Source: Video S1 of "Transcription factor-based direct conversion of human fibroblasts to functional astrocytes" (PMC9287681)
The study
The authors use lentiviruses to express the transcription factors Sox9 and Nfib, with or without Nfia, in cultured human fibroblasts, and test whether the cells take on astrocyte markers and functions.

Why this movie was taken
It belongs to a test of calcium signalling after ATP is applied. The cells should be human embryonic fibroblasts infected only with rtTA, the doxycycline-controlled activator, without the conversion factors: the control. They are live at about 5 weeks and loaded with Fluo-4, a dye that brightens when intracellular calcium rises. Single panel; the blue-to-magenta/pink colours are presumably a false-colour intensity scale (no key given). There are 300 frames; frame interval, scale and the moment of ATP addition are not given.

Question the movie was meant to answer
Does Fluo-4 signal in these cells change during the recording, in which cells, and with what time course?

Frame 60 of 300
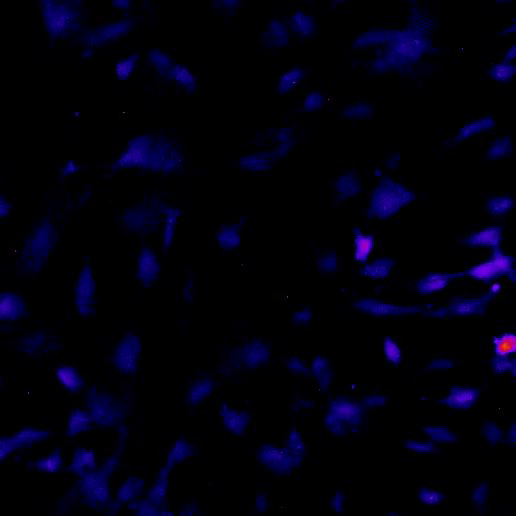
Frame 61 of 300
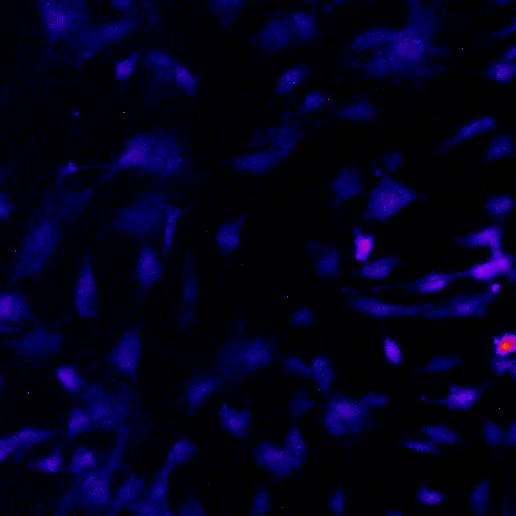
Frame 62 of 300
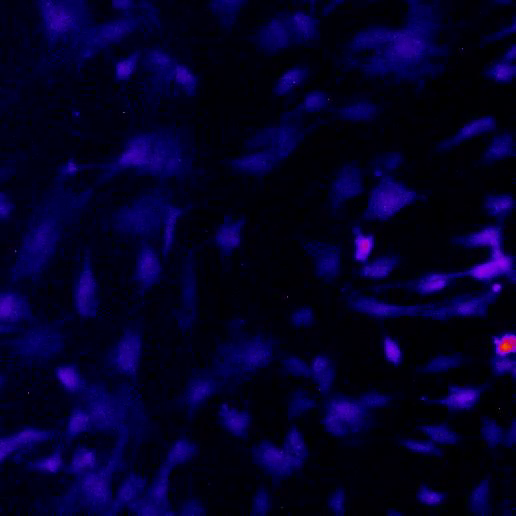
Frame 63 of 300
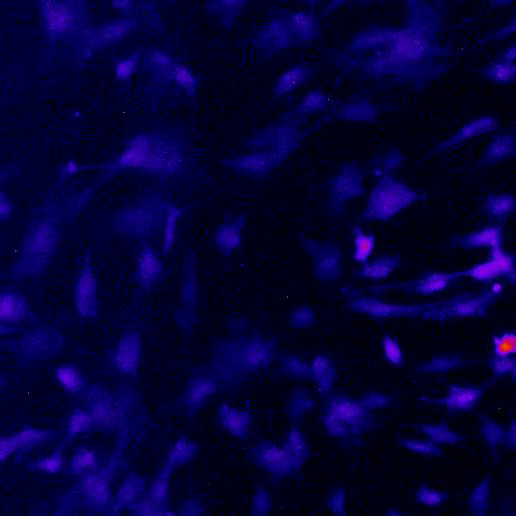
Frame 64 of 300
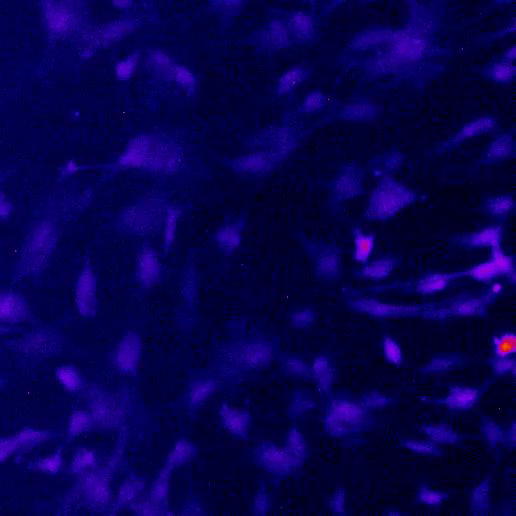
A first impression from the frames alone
One control cell fires three calcium rises with similar steep onsets but very different plateaus, the last rise the largest. Fluo-4 rises at about frames 42-47, 114-119 and 249-254. Each steep phase takes about five frames. The second rise holds for some 40 frames, while the third peaks highest and decays almost at once. The first rise precedes the probable ATP addition, so the cell has activity of its own. A fixed onset with a variable hold suggests that the release step is all-or-none while a separate process, perhaps store-operated entry, sets duration. The longer wait before the largest rise would fit fuller store refilling, but three events in one cell cannot establish that. Stress-driven release is an alternative.

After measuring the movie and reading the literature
One control fibroblast's calcium rises repeatedly, reversing direction
In a dish of unconverted human fibroblasts, one small cell raised its internal calcium once before and twice after ATP was added, each rise larger than the last, and the third swept through the cell in the opposite direction to the first two.

The tests that would decide mechanism (no ATP, no external calcium, store-operated entry block, viability dye) cannot be run on this movie. What follows is one cell of 92 sampled spots, with three main rises.

One compact control fibroblast raises its Fluo-4 signal at frames 44, 117 and 250. The 10-90% rises take 3.7, 5.2 and 3.8 s and the amplitudes are 14, 29 and 53 units against noise near 0.3. Recording was at 1 Hz with ATP added after 60 s, so the first rise precedes ATP. It also follows a field-wide step at frames 31-32, probably stray light, by about twelve seconds, so it is not proven spontaneous. The cell hardly moves, the display does not saturate, and plotted neighbours do not share these steps.

The first reading needs correcting. The long second plateau contains a dip near frame 138 and a second, higher rise at 158. The third rise stays above 90% of its amplitude for about ten seconds, much like the first hump of the second. The first plateau ends when fluid is added. Rise time is similar, but slope and amplitude grow nearly fourfold, which does not support all-or-none release. Store-operated entry is untested. A longer wait before a larger spike rests on two intervals; across spots in the other movies interval and size show no consistent relation.

One measurement is added. The first two rises sweep upward through the cell, the third downward, with separated confidence intervals, the same signs in the raw red channel, and no such gradient in the field-wide step. I then applied the same test to the other movies. Consecutive spikes mostly keep their direction (27 of 34 directional pairs) and 3 of 34 reverse, 1 of 25 in converted cells and 2 of 9 in fetal astrocytes (automated, with some shared cells). Reversal is therefore uncommon but not special to this cell. An overlapping process at the upper end cannot be excluded at this magnification.

The best explanation is ordinary irregular calcium spiking with more than one possible start site, perhaps modulated by ATP in the later rises. The mechanism is inferred. The source paper already reports oscillating control responders and a rule for baseline oscillations; Figure 5, Figure S6 and the supplements show no single-cell timing or direction. Random spikes of variable size are known in astrocytes, many fixed release sites in HEK293 cells, and variable plateaus in human fibroblasts. What is left as new is one direction reversal in one unconverted fibroblast, which is of low interest without many cells filmed faster.

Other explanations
1. All-or-none release with duration set by store-operated entry (first reader), about 10%. For: similar rise times. Against: amplitudes 14, 29, 53; the second hold contains a second rise; the first hold is truncated. Store-operated entry needs zero calcium or blockers and cannot be run here.
2. Longer wait gives a bigger spike through store refilling, about 25% as a contributor. For: the order in this cell (2 intervals). Against: pooled pairs in the other movies show no significant or consistent rule (S2 rho -0.27, p 0.07, 47 pairs; S3 +0.31, p 0.09, 32 pairs; pairs not independent).
3. Stress or dying cell, about 10%. For: compact shape, disturbance at 31, fluid at 61. Against: return near base after E1 and E2, stable half-maximum area from frame 66 (243-296 px). Before that the area grew from 167 to 227 px (frames 20-60), which may be the offset or brightening rather than shape. E3 had not returned to base at the end (39.5 at about frame 300 versus 23.5). No viability dye.
4. Artefact, under 3% for E2 and E3, about 5% for E1. Centroid moves about 1 px or less, the plotted neighbours do not step at these frames, red channel agrees. Field-wide changes at 31-32 and 61-65 are not this cell's events.
5. Two overlapping cells or a process over the cell giving the opposite sweep, about 10%. An upper protrusion lights first in E3 (frame 249); at 10x this cannot be excluded.

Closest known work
Nearest: PMC2917103 (opened, passages): random calcium spikes in unstimulated astrocytes, nucleated by release-channel clusters; amplitude seems smaller when a spike starts while many subunits are still inhibited. Same: irregular intervals, variable size, spread from a starting cluster. Differs: astrocytes and simulation.
PMC5702060 (opened, passages): HEK293 cells have many immobile puff sites, and it cites earlier work that a small number of recurring sites often initiate global signals. Same: several possible start sites. Differs: puffs under TIRF in HEK293 and HeLa, not whole-cell spikes in fibroblasts.
PMC3848849 (opened, passages): human subcutaneous fibroblasts, Fluo-4; bradykinin gives a rise and calcium-dependent plateau, absent or prolonged in some cells. Differs: between cells, agonist.
PMC9652790 (opened, passages): human cardiac stromal cells, spontaneous oscillations through SOCE and IP3R, drug-tested.
PMC4203723 (opened, passages): a subset of human mesenchymal stem cells oscillates spontaneously.
Source PMC9287681 (opened).
Left as new: only the measured reversal of sweep direction between spikes in one unconverted fibroblast, n = 1; a last search found no matching report.

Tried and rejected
First cell mask misplaced, discarded; a check is correct. Rejected: saturation, drift and global steps as causes of E2 and E3; a single-plateau reading of E2. Came out against the reading: no consistent interval-amplitude rule; direction usually conserved, 27 of 34 pairs. Unclear: whether the frame 31 disturbance triggered E1; an edge cell (505,346) also rises at 31. Weaknesses of a check: neighbouring spots can share a cell, one event was counted twice at spot (55,406), S3 directional fits are often weak. Not runnable: ATP-free, zero-calcium, blocker, viability-dye and faster recordings.

